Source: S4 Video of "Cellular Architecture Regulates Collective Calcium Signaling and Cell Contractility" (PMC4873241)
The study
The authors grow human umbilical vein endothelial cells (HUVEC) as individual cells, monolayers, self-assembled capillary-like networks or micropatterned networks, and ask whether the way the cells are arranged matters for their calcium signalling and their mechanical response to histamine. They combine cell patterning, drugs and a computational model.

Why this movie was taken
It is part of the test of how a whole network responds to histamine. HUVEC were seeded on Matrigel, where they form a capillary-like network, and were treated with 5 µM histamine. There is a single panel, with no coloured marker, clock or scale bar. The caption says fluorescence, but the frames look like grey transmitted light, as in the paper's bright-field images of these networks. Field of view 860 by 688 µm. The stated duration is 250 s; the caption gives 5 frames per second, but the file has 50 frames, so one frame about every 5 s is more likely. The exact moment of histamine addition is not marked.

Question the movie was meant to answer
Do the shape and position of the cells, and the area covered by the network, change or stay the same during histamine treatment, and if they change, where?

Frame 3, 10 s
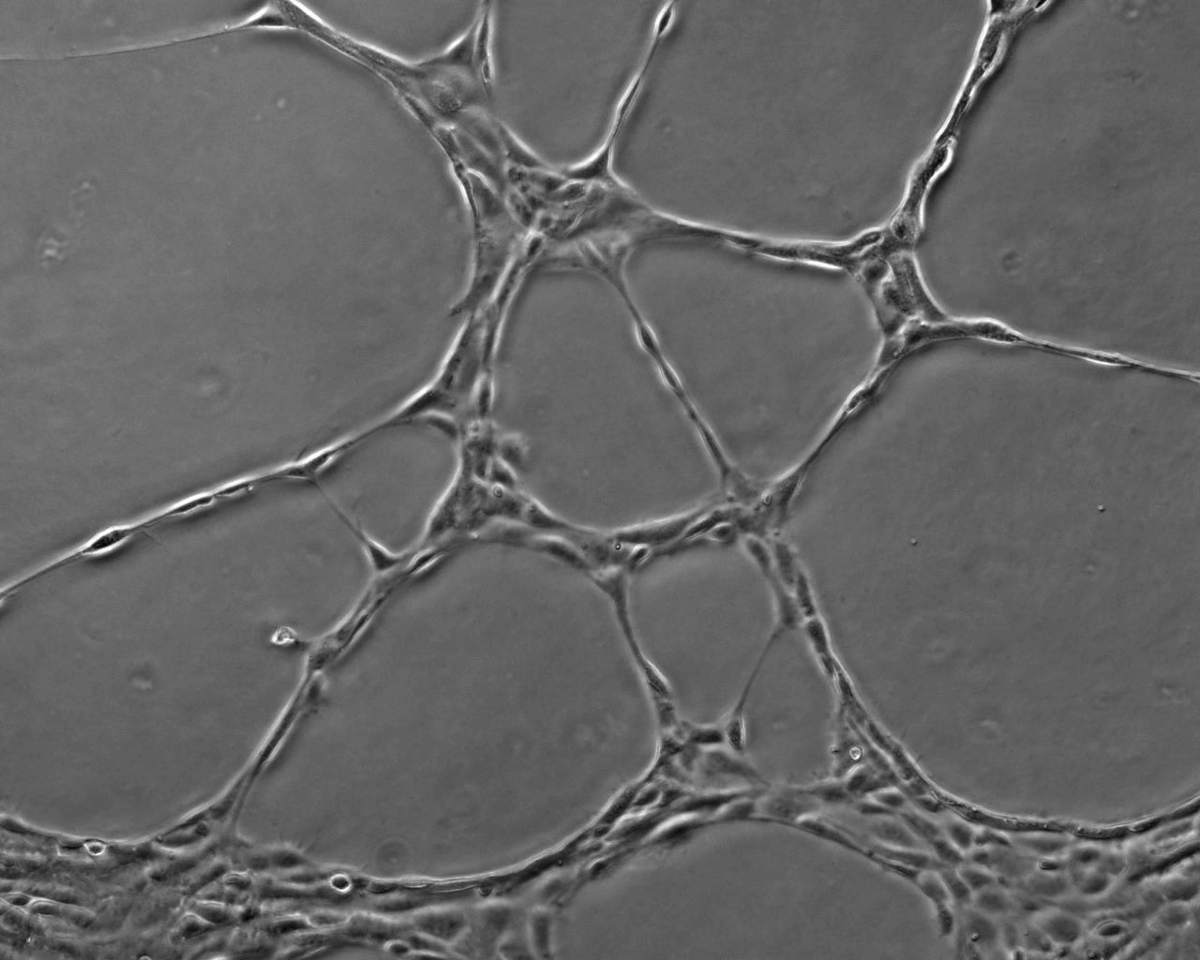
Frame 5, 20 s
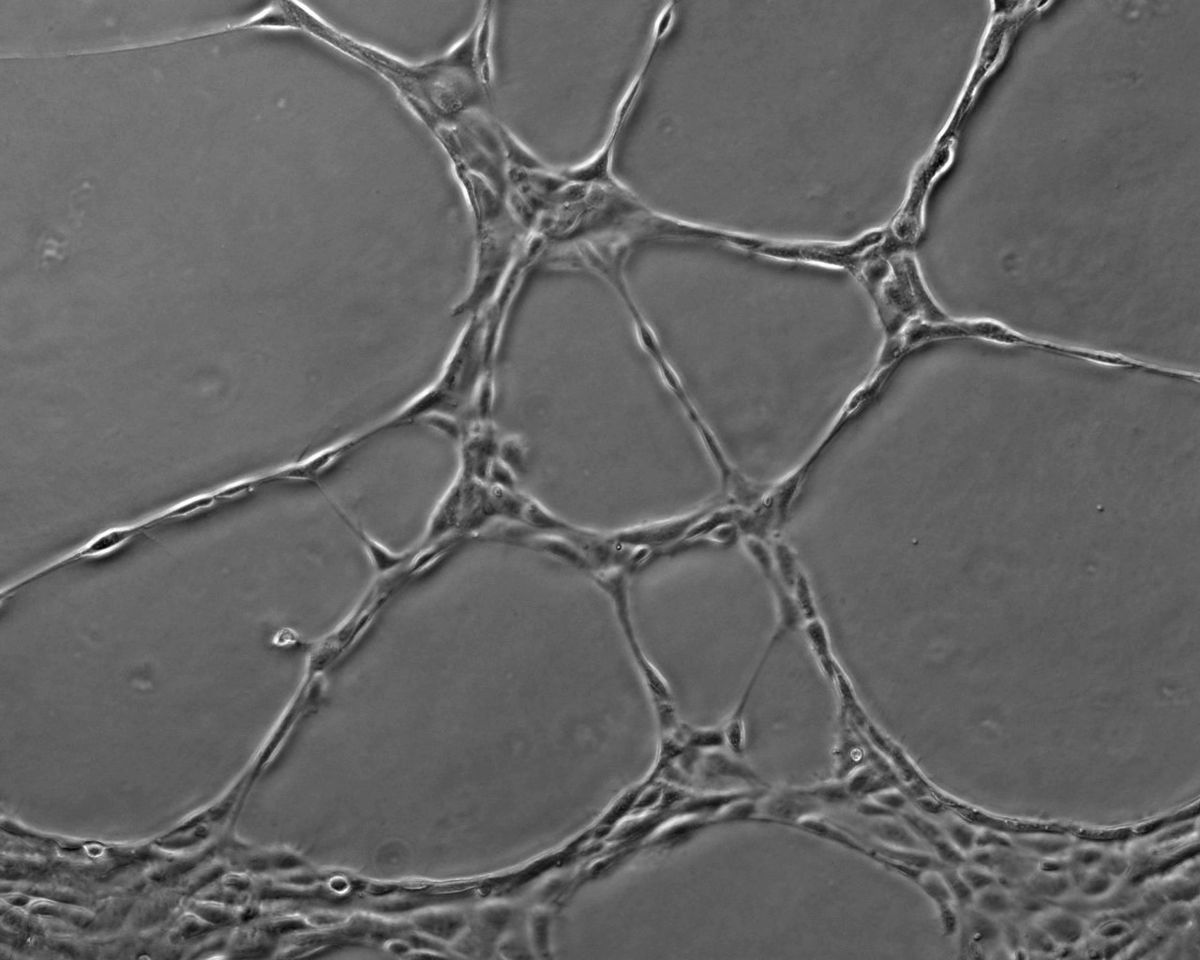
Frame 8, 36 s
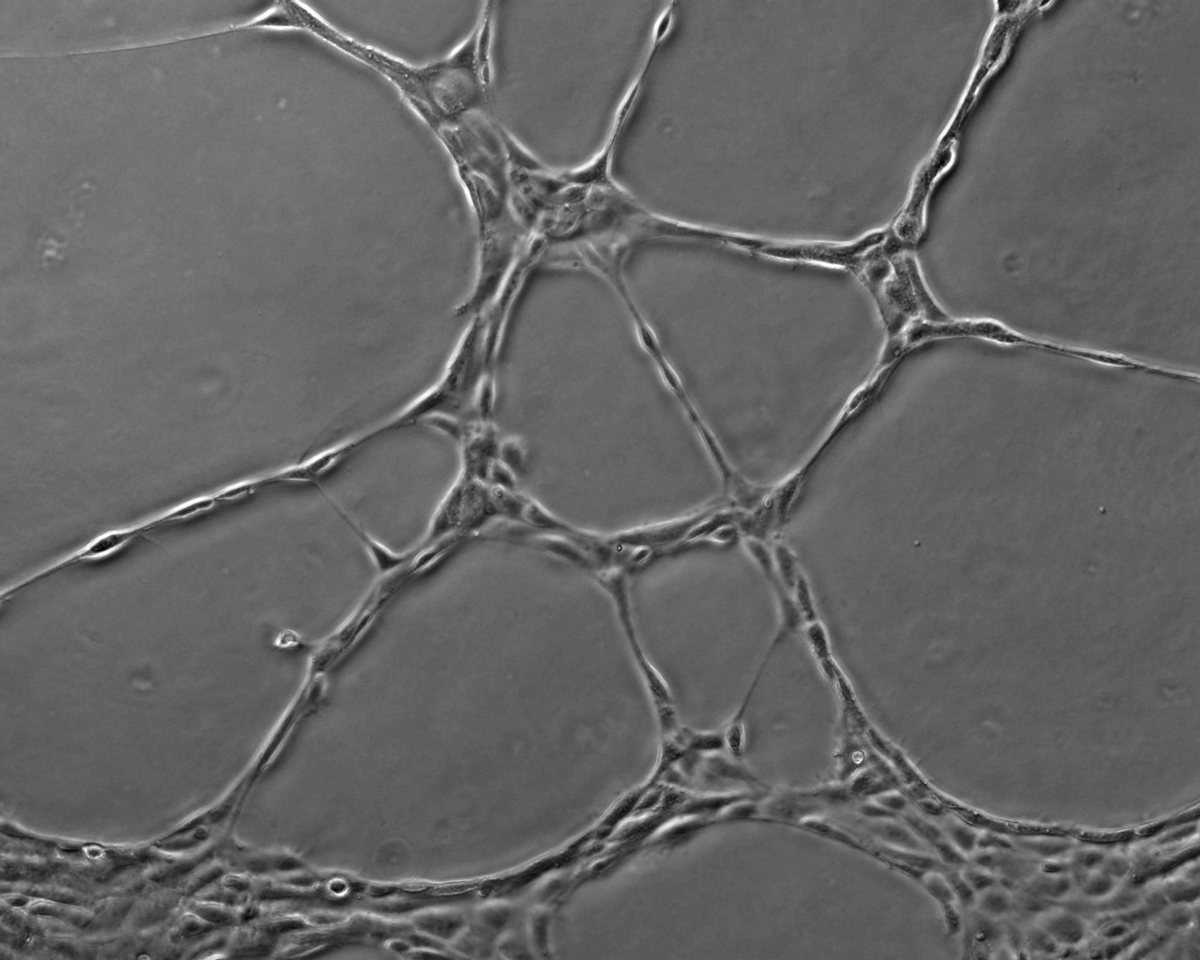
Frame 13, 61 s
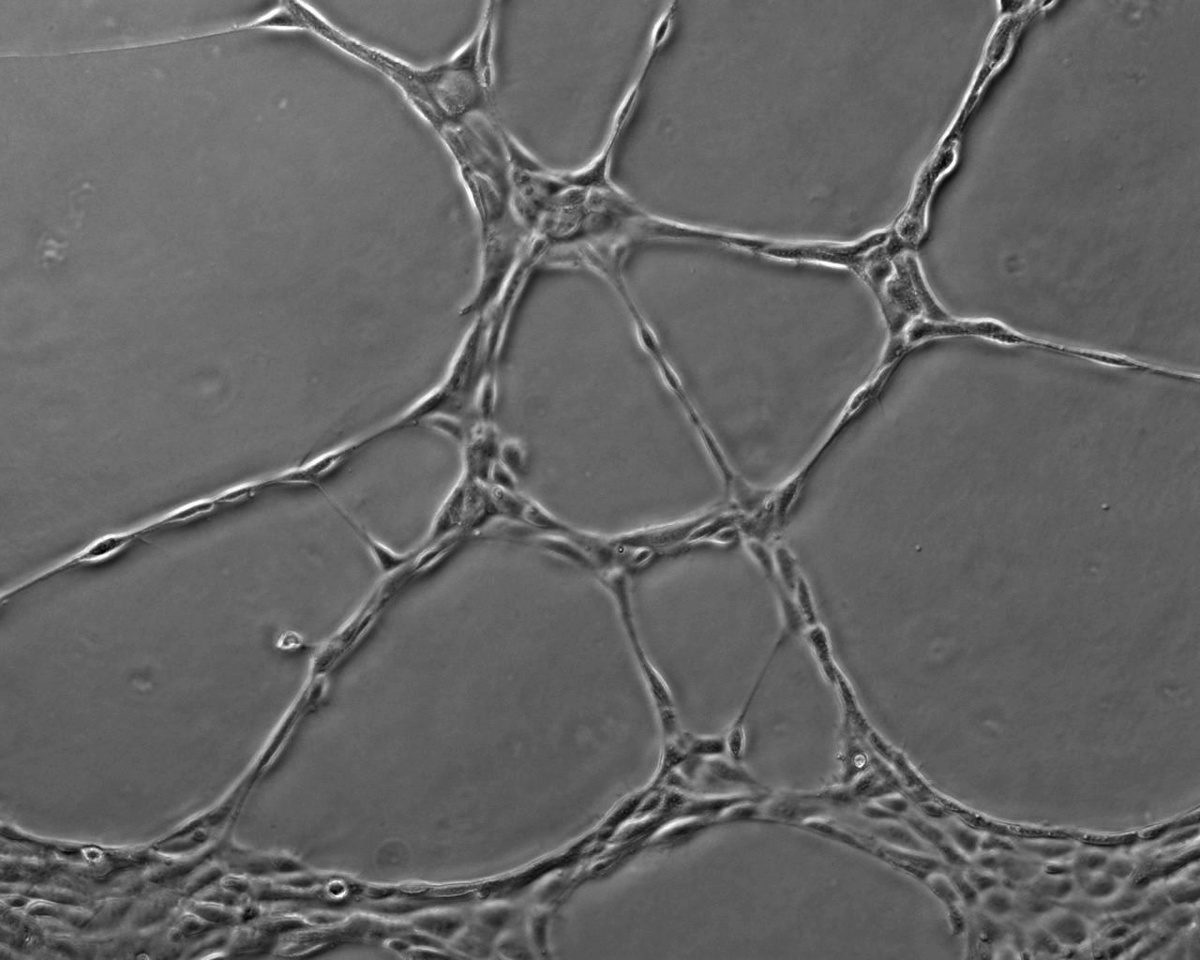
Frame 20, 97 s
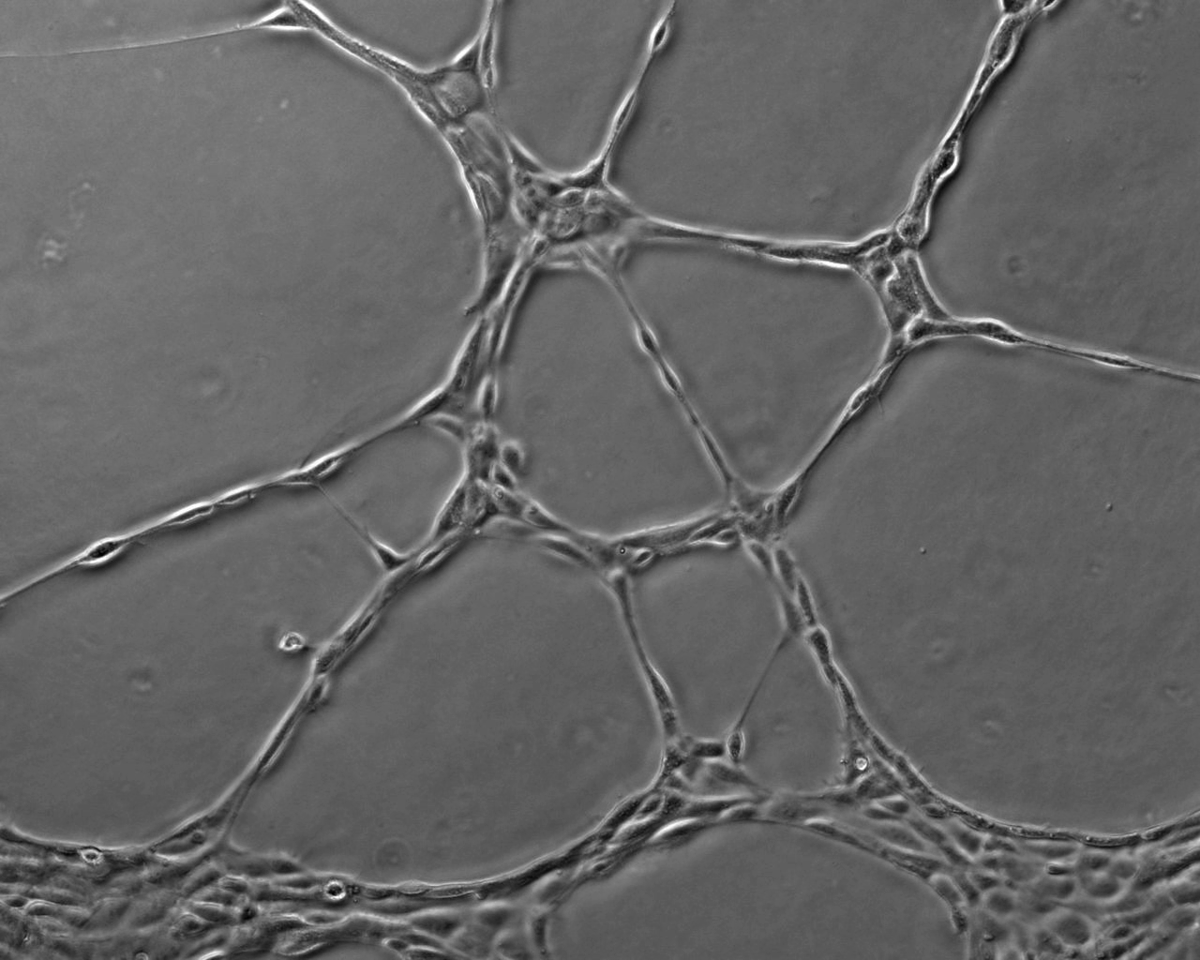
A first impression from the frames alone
The whole connected network starts to deform within about 10 s of the probable fluid addition. Seen: almost nothing moves from 0 to 5 s. An abrupt optical change and loss of loose particles follow by 10 s. By 20 s half of the tracked cell regions have moved 1 µm or more in differing directions, and the median reaches about 4 µm by 61 s. The companion HBSS recording of this same field moves only about 0.4 µm at the median. Known: H1-Gq-IP3 calcium release takes seconds, while visible endothelial contraction usually takes tens of seconds. Inference: cells already under tension in cords may turn a small rise in myosin activity into movement almost at once, because there is little slack to take up. This argues against treating the network as mechanically silent under histamine. The addition time is unmarked, so the latency is provisional.

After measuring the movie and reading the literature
Endothelial network moves within seconds of fluid change
In one movie a web of human vessel-lining cells starts moving and dragging its gel within about ten seconds of the probable histamine addition; the shrinkage is already published, and whether histamine or the added fluid causes the first seconds is untested.

What is missing comes first. No movie has vehicle added with the same flow, no time lapse has an H1 or myosin block, and the addition is unmarked. The cause of the first seconds is therefore inferred, and the idea that tensioned cords have little slack is untested.

The movement itself is real. In S4, frames 1 and 2 are still (0.02 µm). The image then changes abruptly, with an apparent 1 µm shift whose pattern does not match what follows. Leaving that out and measuring from frame 3, about 124 of 213 patches exceed 1 µm two frames later; the median is 4.1 µm at frame 13 and 7.4 µm at the end. Motion extrapolates to frame 3 itself.

It looks like cells pulling. It is largely non-affine, and gel far from cells moves about a third as much as the cells, already in the first two intervals. Some results disagree: two gel gaps matched as whole regions moved 5 to 8 µm, the affine area strain is slightly positive, and texture area is unchanged from first to last frame because the optical jump offsets a 6% fall.

Early motion is also seen in 2 of 2 other histamine network movies. In S3, addition is apparent at frame 12, calcium half-rise is at frame 15 and motion begins at frame 17.7, with a 95% range of 14.4 to 18.8. This range overlaps the calcium rise, so their order is not settled. S6 nuclei move in a short burst and then slowly. The minute-long decay of S4 was not seen in S3 or S6.

The HBSS movie ends on the frame where S4 begins (r 0.99). It shows a quiet network just before treatment, with no sign of an addition event. It does not exclude flow, which can itself cause an early stress transient in HUVEC. About 40% of displacement also remains with BAPTA.

The source paper already reports the contraction, its partial calcium dependence and the HBSS result, using before and after measurements. It does not claim mechanical silence. What is left as new is small: an early onset, in three single fields, plus a caution about the control. Histamine contraction is the likely main cause over minutes (about 80%), less certain for the first 10 s (about 60%). The deciding experiment is flow-matched vehicle, then histamine with and without H1 or myosin block, imaging calcium and motion together at 1 Hz or faster.

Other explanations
1. Flow disturbance or recoil after pipetting. For: coincides with the optical change; no flow-matched control; first S4 steps are weakly opposite to the jump (r -0.11 to -0.23); S6 moves in a burst then slows; residual motion with BAPTA; PMC9232152 shows an addition-only transient in HUVEC. Against: total motion is about 7 times the jump, is centred on cells and continues for minutes. Main cause of the first 5-10 s about 30%; of the whole response about 8%.
2. Optical or focus artefact. Explains much of the frame 2-3 jump and the area change. From frame 4 illumination is stable and patch match is about 0.99. Cause of later motion about 2%.
3. Pause or splice between frames 2 and 3. For: abrupt change, no clock. Against: the later pattern is absent at frame 3. About 20%; it would make the S4 latency unknown.
4. Stage drift. About 5 µm mean motion, but 6.2 µm rms non-affine remains at frame 50. Sole cause under 2%; a part is possible.
5. Gel swelling or sliding. For: two gaps with large apparent gel shifts and positive area strain. Against: patch tracking gives least motion far from cells. About 8%.

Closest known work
Nearest, opened: PMC4873241 (the source): same cells, networks, drug, contraction and calcium dependence. Left as new: only the early timing in its own movies and the weakness of S5 as a flow control.
PMC6125323 (opened, passages): histamine on microvascular monolayers; rapid calcium, RhoA, junction-tension marker at 3 min, blocked by BAPTA and ROCK inhibition. Same pathway; no displacement onset in the passages read.
PMC9232152 (opened, passages): HUVEC stress with TNF-alpha at about 4-min sampling; addition flow alone gives an early transient. Different agonist; supports the flow rival.
PMC3149001 (opened, passages): model of MLC activation over minutes; no displacement.
PMC10717653 and PMC4749947: search abstracts only (thrombin MLC at 3 min; HUVEC micropost traction).

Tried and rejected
Global phase correlation to frame 1 locked on a false peak from frame 26; patch tracking used. Texture area from frame 1 rejected because the optical jump cancels the change. S3 tracking across the addition rejected because brightening changes templates. S3 whole-image mean rejected for calcium because background falls. Whole-gap matching replaced by patches, but its larger shifts are reported as contrary. Withdrawn from my first version: calcium shown to precede motion; a one-minute decay as general; top speed at once as general. Searches found no second-scale record of histamine traction in endothelium; the search covers titles and abstracts of open papers only.

